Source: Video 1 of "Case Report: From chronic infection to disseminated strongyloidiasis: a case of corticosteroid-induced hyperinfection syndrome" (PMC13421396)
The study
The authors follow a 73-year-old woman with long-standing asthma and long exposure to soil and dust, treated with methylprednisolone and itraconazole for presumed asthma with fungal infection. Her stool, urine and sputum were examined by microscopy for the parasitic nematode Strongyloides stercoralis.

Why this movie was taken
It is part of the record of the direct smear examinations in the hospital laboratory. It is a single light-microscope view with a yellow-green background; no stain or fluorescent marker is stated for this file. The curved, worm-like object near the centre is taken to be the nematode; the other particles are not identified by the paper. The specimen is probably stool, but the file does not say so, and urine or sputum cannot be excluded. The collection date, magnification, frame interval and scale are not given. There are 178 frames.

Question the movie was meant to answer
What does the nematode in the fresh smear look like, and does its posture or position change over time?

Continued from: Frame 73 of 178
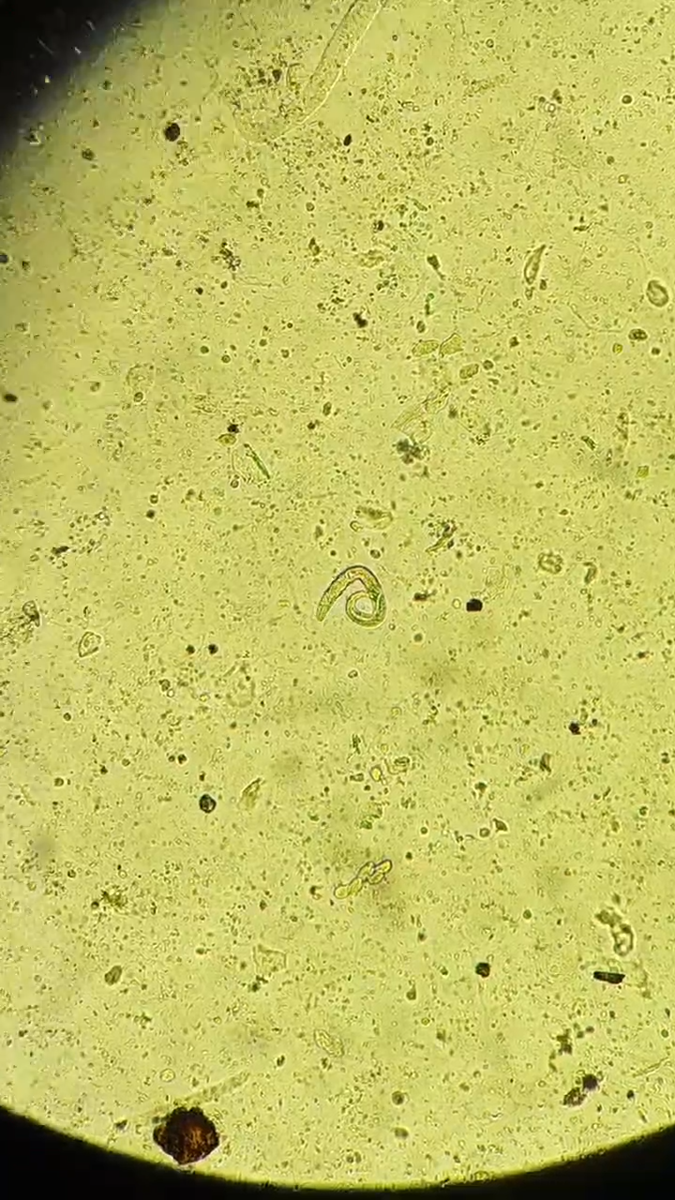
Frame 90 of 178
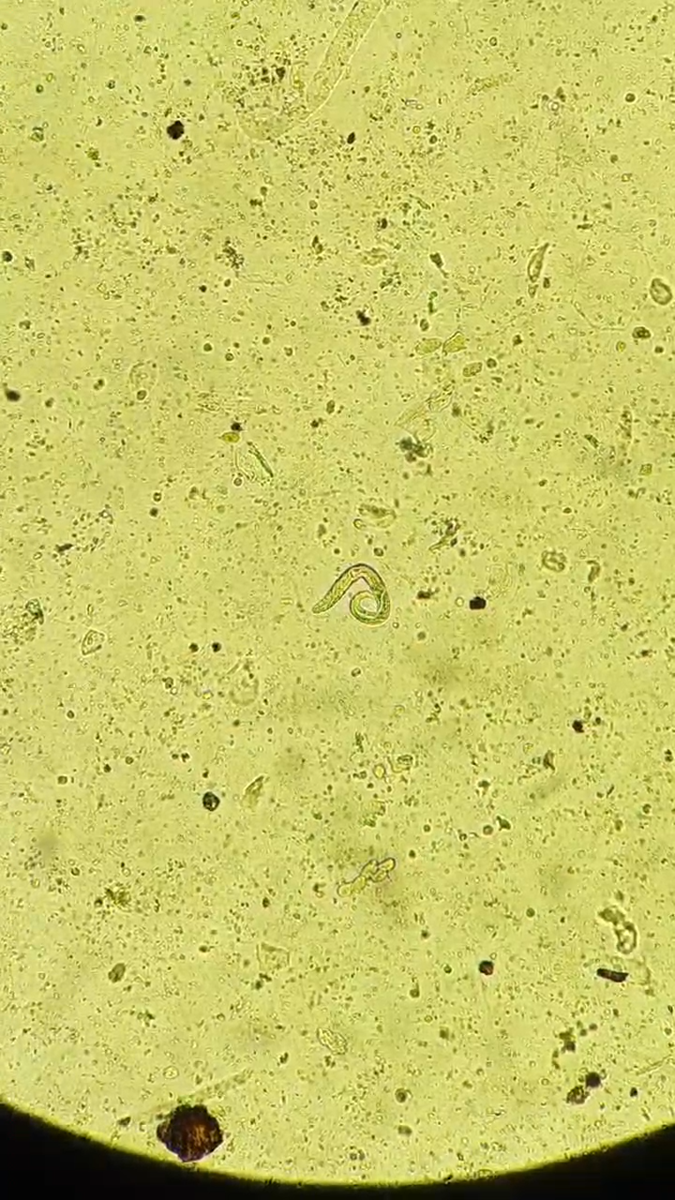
The larva finishes its slow closing and then bends its free end back outward. The hook tightens a trace more until about frame 79. After that the outer part of the free arm straightens and turns away from the coil, carrying the tip nearly a body width by frame 90. The midbody arch keeps its angle and the inner part of the arm hardly moves, so the arm ends slightly S-shaped. The opposite end stays rolled. The particles drift slightly together, but the free tip moves against that drift, so the larva itself is changing shape.

Inner-side muscle near the free end is probably letting go while outer-side muscle there shortens. Elastic recoil could straighten the arm, but it would not readily bend it past straight to the other side, so an active bend is more likely unless the worm's resting shape is itself curved that way. If this end is the head, as its anatomy suggests, the movement resembles head probing, while the arch and coil behind it keep their tone. The larva still gains no ground, and no bend visibly travels along its body.

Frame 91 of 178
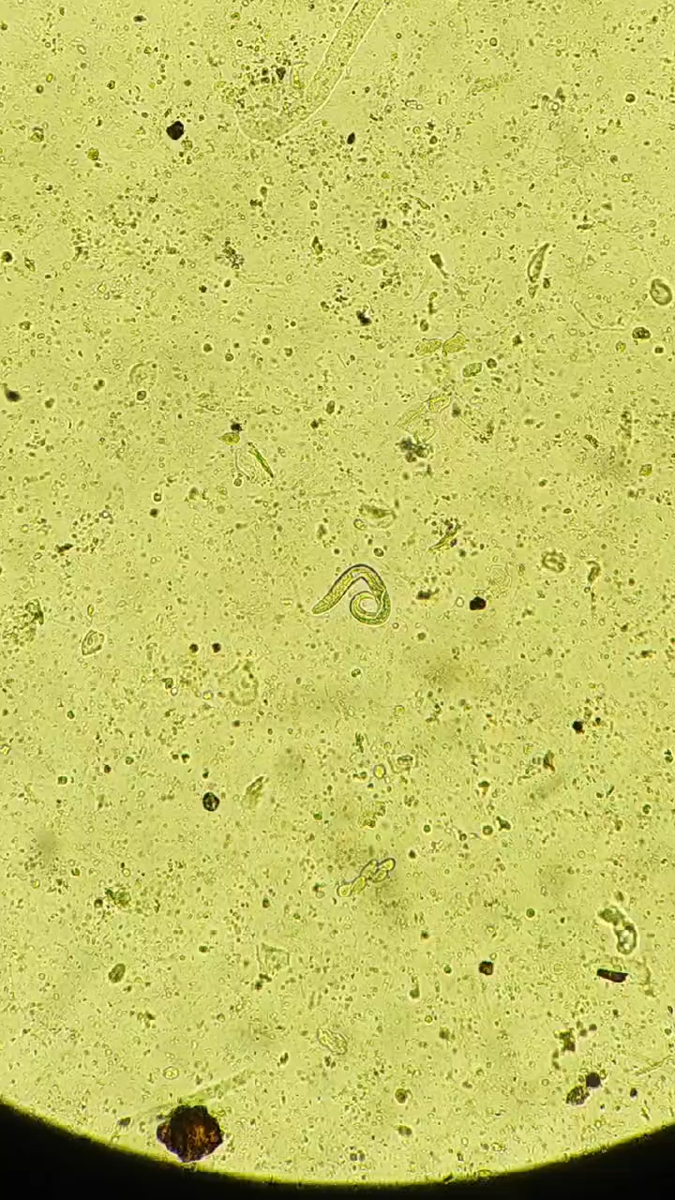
The larva does not visibly change over this single-frame step. Its outward-turned free end, the midbody arch and the rolled end keep the same shape and place among particles that also stay put. The outward bend reported at frame 90 therefore neither advances measurably nor reverses, which says little about whether the stroke has ended.

The free arm still curves one way near the arch and the other way near its tip, so muscle on opposite sides is probably holding tone in neighbouring parts of the arm. The larva's interior and the surrounding grains look crisper because the image sharpened, so neither a tissue change nor new microbes should be read into it.

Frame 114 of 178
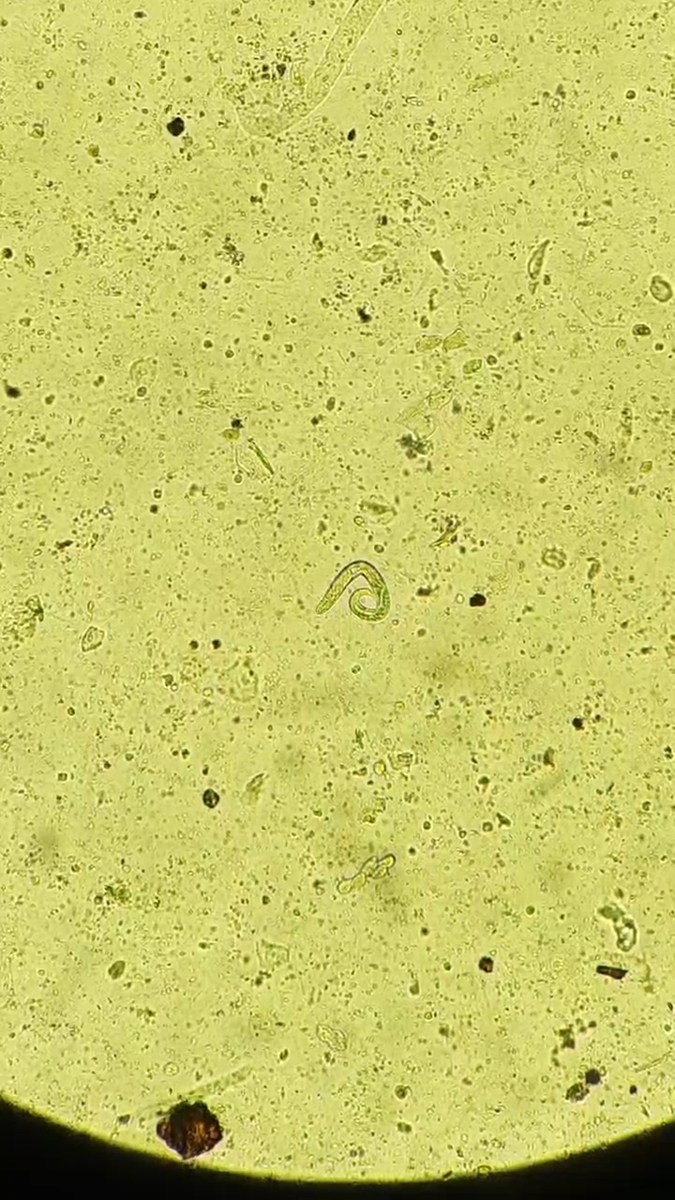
The larva swings its free end back toward the coil, undoing the outward bend reported at frame 90. The end stays turned outward until about frame 97, moves in fairly quickly until about frame 108, and then creeps. The S-shape of the arm is gone, and the tip ends about half a body width or more closer to the coil. The angle at the midbody arch hardly changes, and the opposite end stays rolled. The particles share a tiny drift, but the tip moves differently from them, so the larva is changing shape.

Outer-side muscle near the free end has probably relaxed while inner-side muscle shortened again. Elastic recoil could help return the arm to straight, so this half of the movement may be partly passive. An outward bend followed by a return still fits slow probing by one end, while the rest of the body keeps its tone. The strokes are now much smaller than the sweep before frame 54, but whether this reflects fatigue, cooling or ordinary variation cannot be told. The larva still gains no ground.

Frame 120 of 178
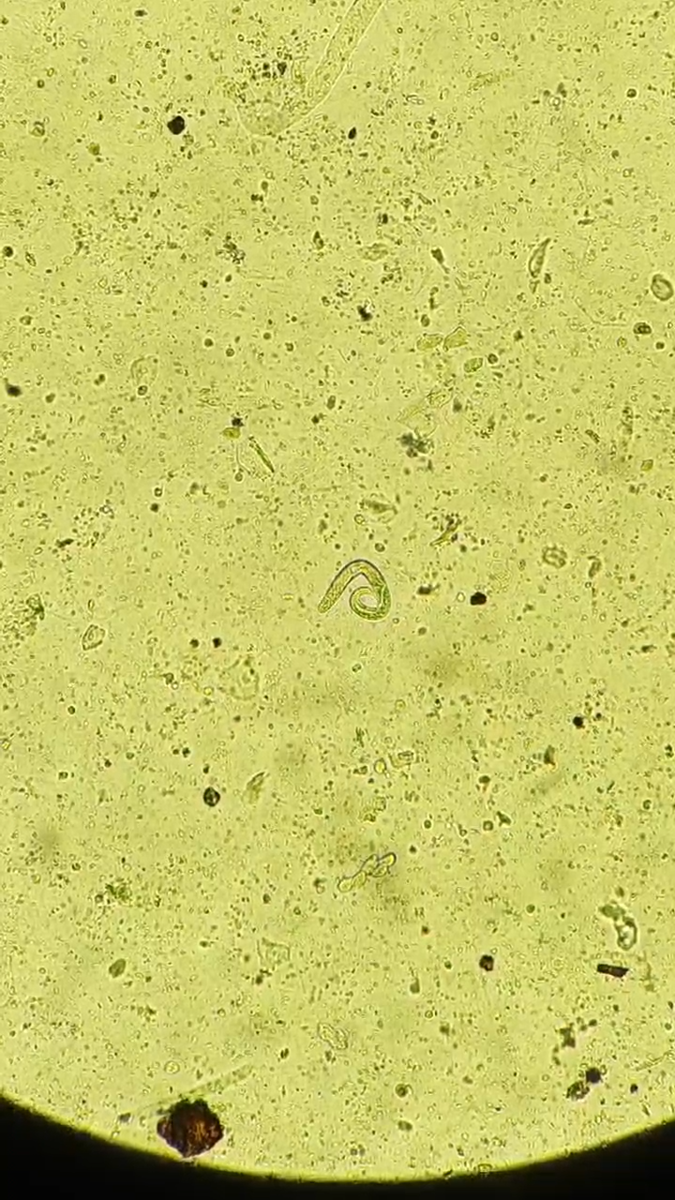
The larva pauses again after reclosing its hook. Over these six frames its free arm, midbody arch and rolled end keep essentially the same shape. Any shift of the free tip is about as small as the slight drift shared with the neighbouring particles, so it cannot be counted as a stroke. The gentle closing seen up to frame 114 has neither clearly continued nor begun to reverse.

The pattern so far is small bends of one end separated by holds, with the opposite end staying coiled. Inner-side muscle is probably keeping the hook closed, since the larva had partly let it open and then drew it back, but a hold this short cannot exclude passive stiffness or very slow movement. Nor does it show that the larva is weakening, because earlier holds were followed by renewed bending. The larva still makes no headway.

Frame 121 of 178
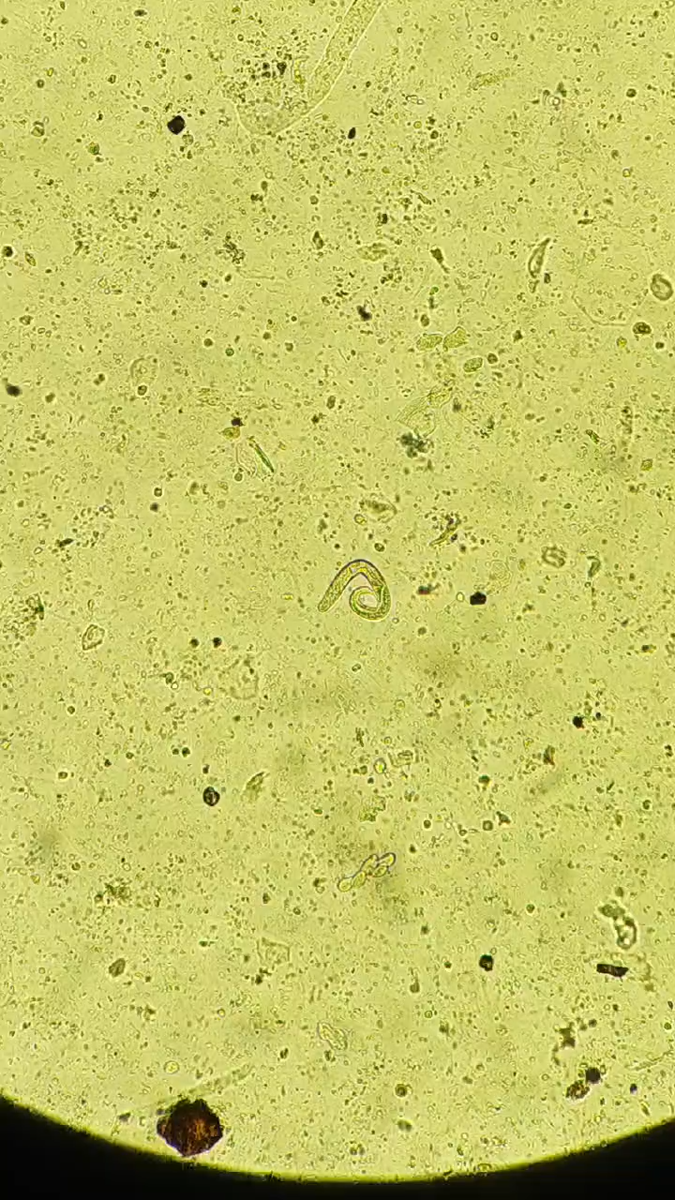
The larva does not visibly change its posture over this single-frame step. Its free arm, midbody arch and rolled end keep the same shape and place beside particles that also stay put, so the pause after the hook reclosed simply continues. Inner-side muscle is probably still keeping the hook closed, but one still frame cannot separate that from passive stiffness or from movement too slow to see.

The granular interior and body wall look crisper because the image sharpened, not because the tissue changed. The pale gap is clear again beside the arch. It lies at the same point along the body, roughly 30% back from the free tip, as it did before the arch had sharpened there, so it is more likely a real gap between organs than refraction at the bend. If the free end is the head, that position fits the pharynx–intestine junction of a rhabditiform larva better than a genital primordium, which lies about halfway along (PMC11784425). The outline of the pharynx is still not resolved, so the identification stays probable.

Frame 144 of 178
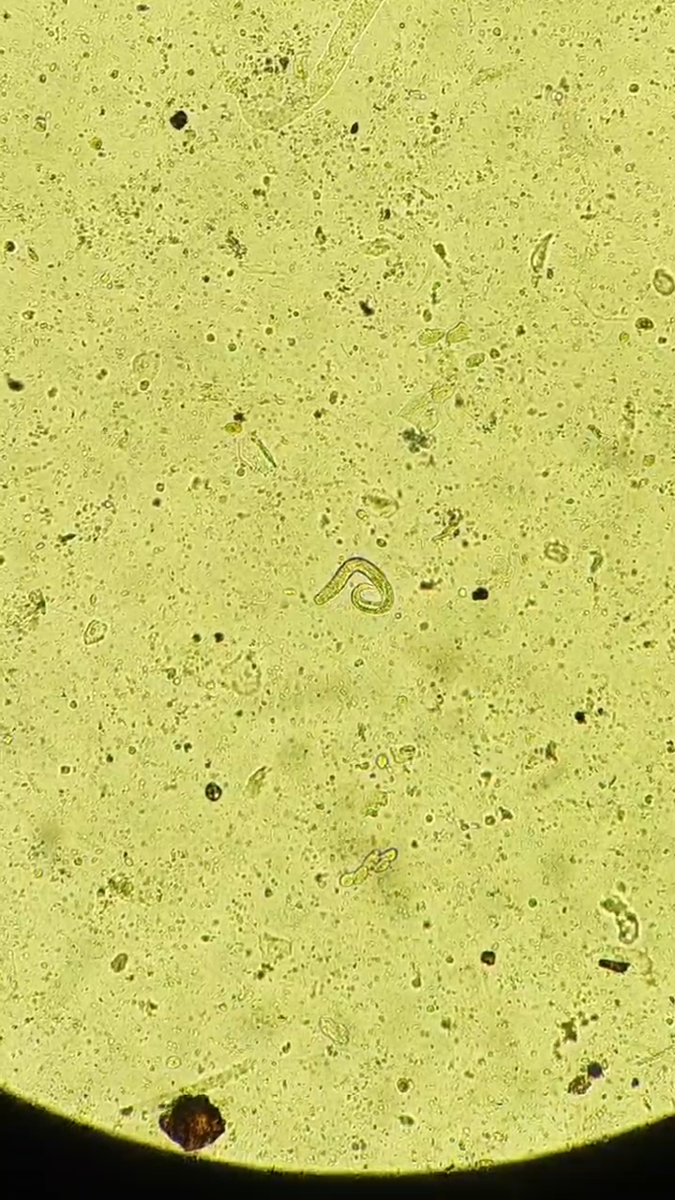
The larva turns its free end outward again and splays its hook, ending the pause that followed the reclosing. The outer part of the free arm bends away from the coil once more, carrying the tip by about half a body width. The midbody arch becomes lower and broader, and the coil at the other end flattens. Nearly all of this happens by about frame 134, and the larva then holds the new shape. The particles share a slight drift, but the free tip moves the opposite way along one axis, so the larva itself is changing shape.

This opening involves more of the body than the one before frame 90, because inner-side muscle at the arch has probably eased as well. Elastic recoil could broaden the arch, but the outward turn of the tip again goes past straight and so favours outer-side muscle there. The repeat, after an intervening return, fits continuing control of muscle tone. There is no regular rhythm to measure. With the rear still coiled and no bend visibly travelling along the body, the larva changes posture without making clear headway.

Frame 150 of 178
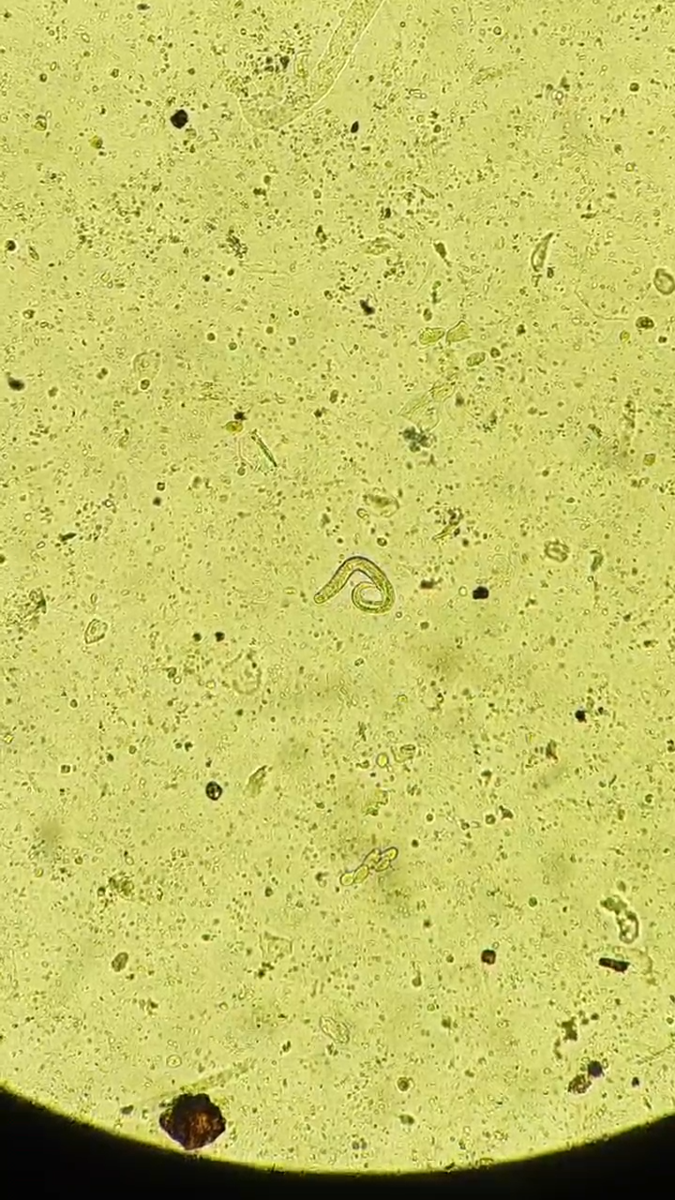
The larva holds its opened hook over these six frames. The free end stays turned outward, the midbody arch stays broad and the other end stays curled and slightly flattened, all in the same place relative to the surrounding particles. The opening had already finished well before frame 144, so this continues a hold rather than interrupting a stroke.

The hook has now rested at both a more closed and a more open angle, so it does not seem to have just one resting shape. That fits muscle on the two sides of the free arm being reset to different levels of tone, and the outward-turned tip is not easily explained by elastic settling of a straight body. Movement as fast as the last opening would have shown in six frames, so this is a real pause, but it says little about vigour. The larva still makes no headway.

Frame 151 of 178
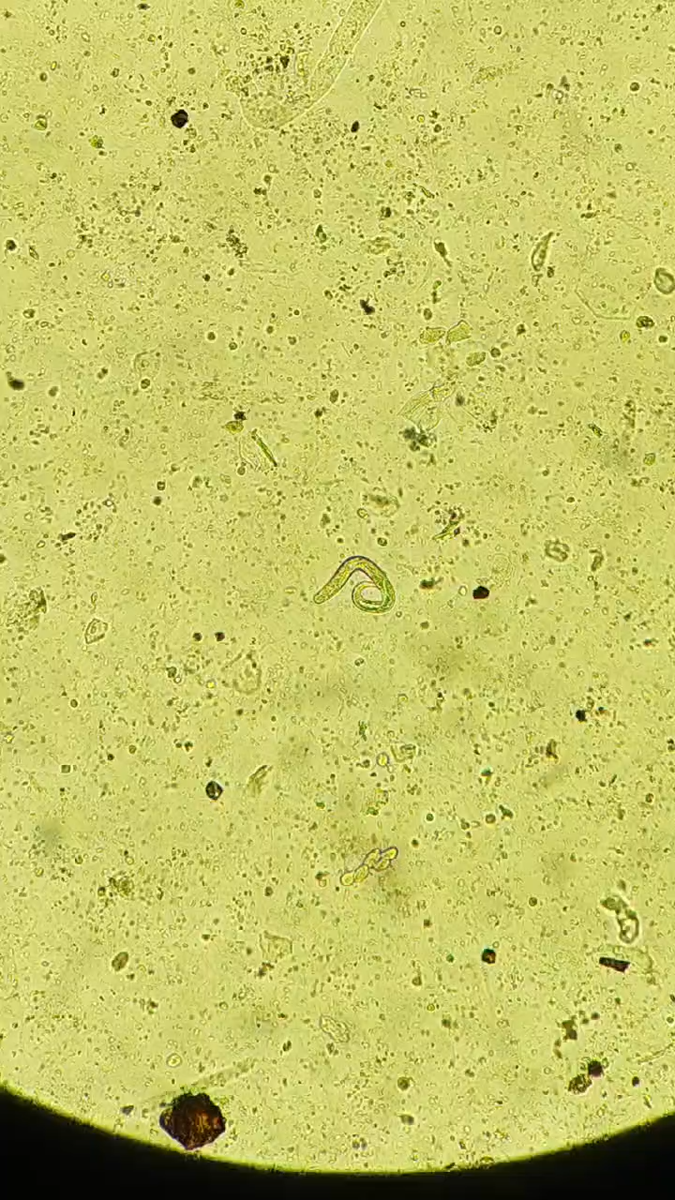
The larva does not visibly change its posture over this single-frame step. Its free end stays turned outward, the midbody arch stays broad and the other end stays curled, beside particles that also hold their places. The hold at the more open angle simply continues.

The granular interior and body wall look crisper because the image sharpened, not because the tissue changed. The same sharpening outlines a short chain of joined oval bodies some distance from the worm. They resemble budding fungal cells, but the clearest of them is at least as wide as the larva. First-stage *Strongyloides* larvae are about 14–15 micrometres across (PMC11784425), so these bodies would be large for common gut yeasts such as *Candida*, and plant cells from food are also possible. They do not change and cannot be taken as evidence of fungal infection.

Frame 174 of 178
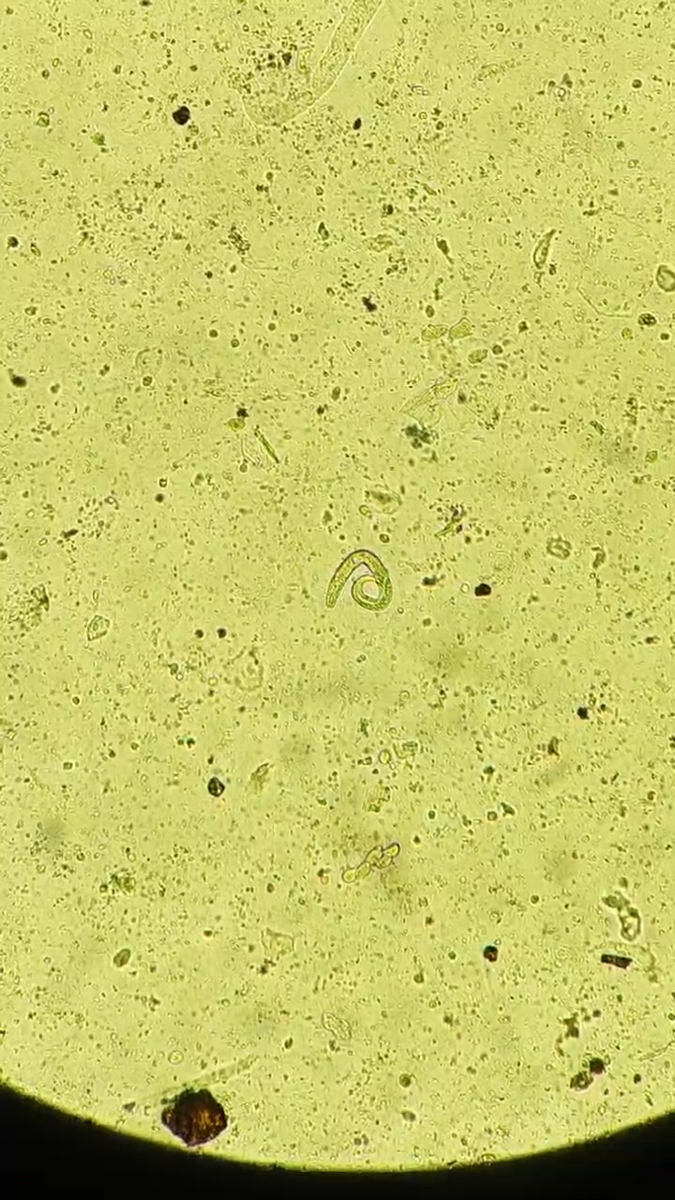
The larva closes its hook again, in two stages. Up to about frame 163 the midbody arch narrows and rises and the coil rounds up and edges toward the free arm, while the free end still points outward. Then the free arm itself bends in, and its tip reaches about one body width closer to the coil, well beyond the slight drift shared by the particles. The outer arm now curves inward, as it did after the first closing.

Muscle along the inside of the arch and rear is probably shortening first, and inner-side muscle nearer the free end follows. In an unanchored body, contraction at one bend would pull on both sides and reposition the animal very little, consistent with the lack of headway.

This order, from coil and arch toward the free end, could reflect a signal passing forward along the body. It is a single instance, and no bend is seen to travel. A second reclosing after a second opening further weakens one-way elastic settling, and favours muscle tone still being adjusted. The cycle has no clear rhythm.

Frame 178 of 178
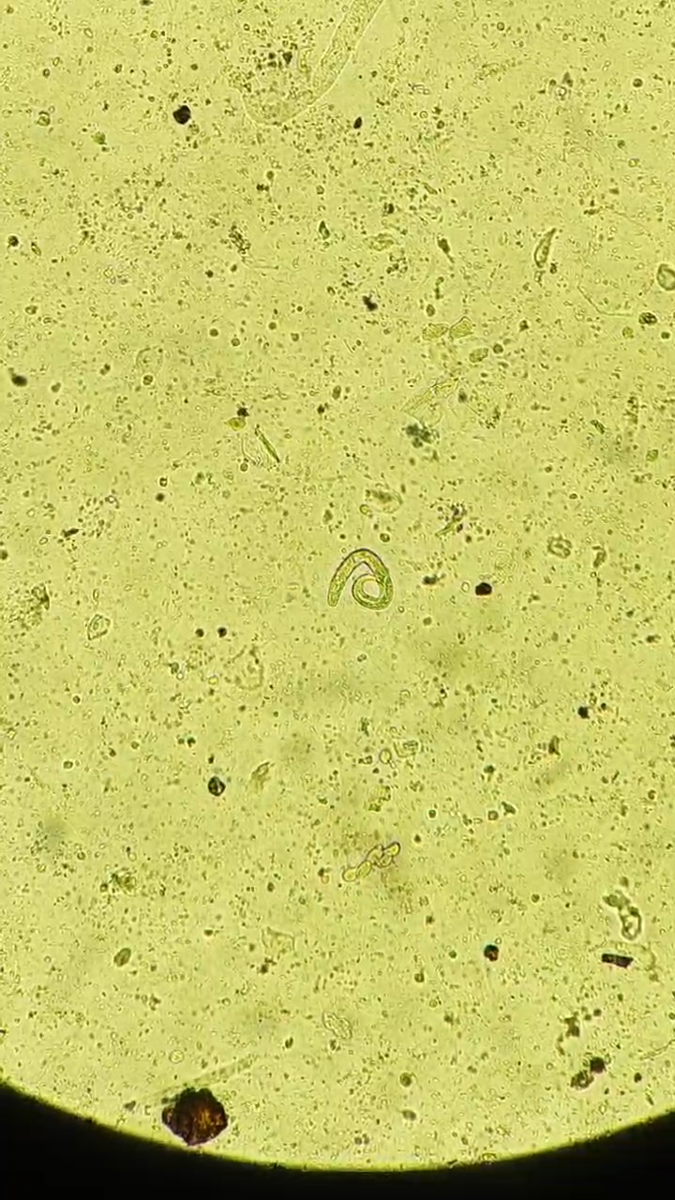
The larva ends the movie holding its reclosed hook, with little further bending over these four frames. The free tip lies about a tenth of a body width closer to the coil, the last of the closing reported at frame 174 rather than a new stroke. The midbody arch stays narrow and the other end stays rolled. Inner-side muscle is probably still keeping the hook closed, though so short a hold cannot exclude passive stiffness.

Across the movie, the larva is alive and changes posture without clearly changing place: an abrupt re-coiling of the rear and one large sweep of the free end are followed by smaller outward and inward bends around a persistent coil. Smaller bends later on could reflect fatigue, cooling or ordinary variation. Movement proves viability. The body's proportions make a rhabditiform larva more likely than a filariform one, but they do not settle species, specimen type or whether autoinfection is under way; those need resolved anatomy and clinical evidence.

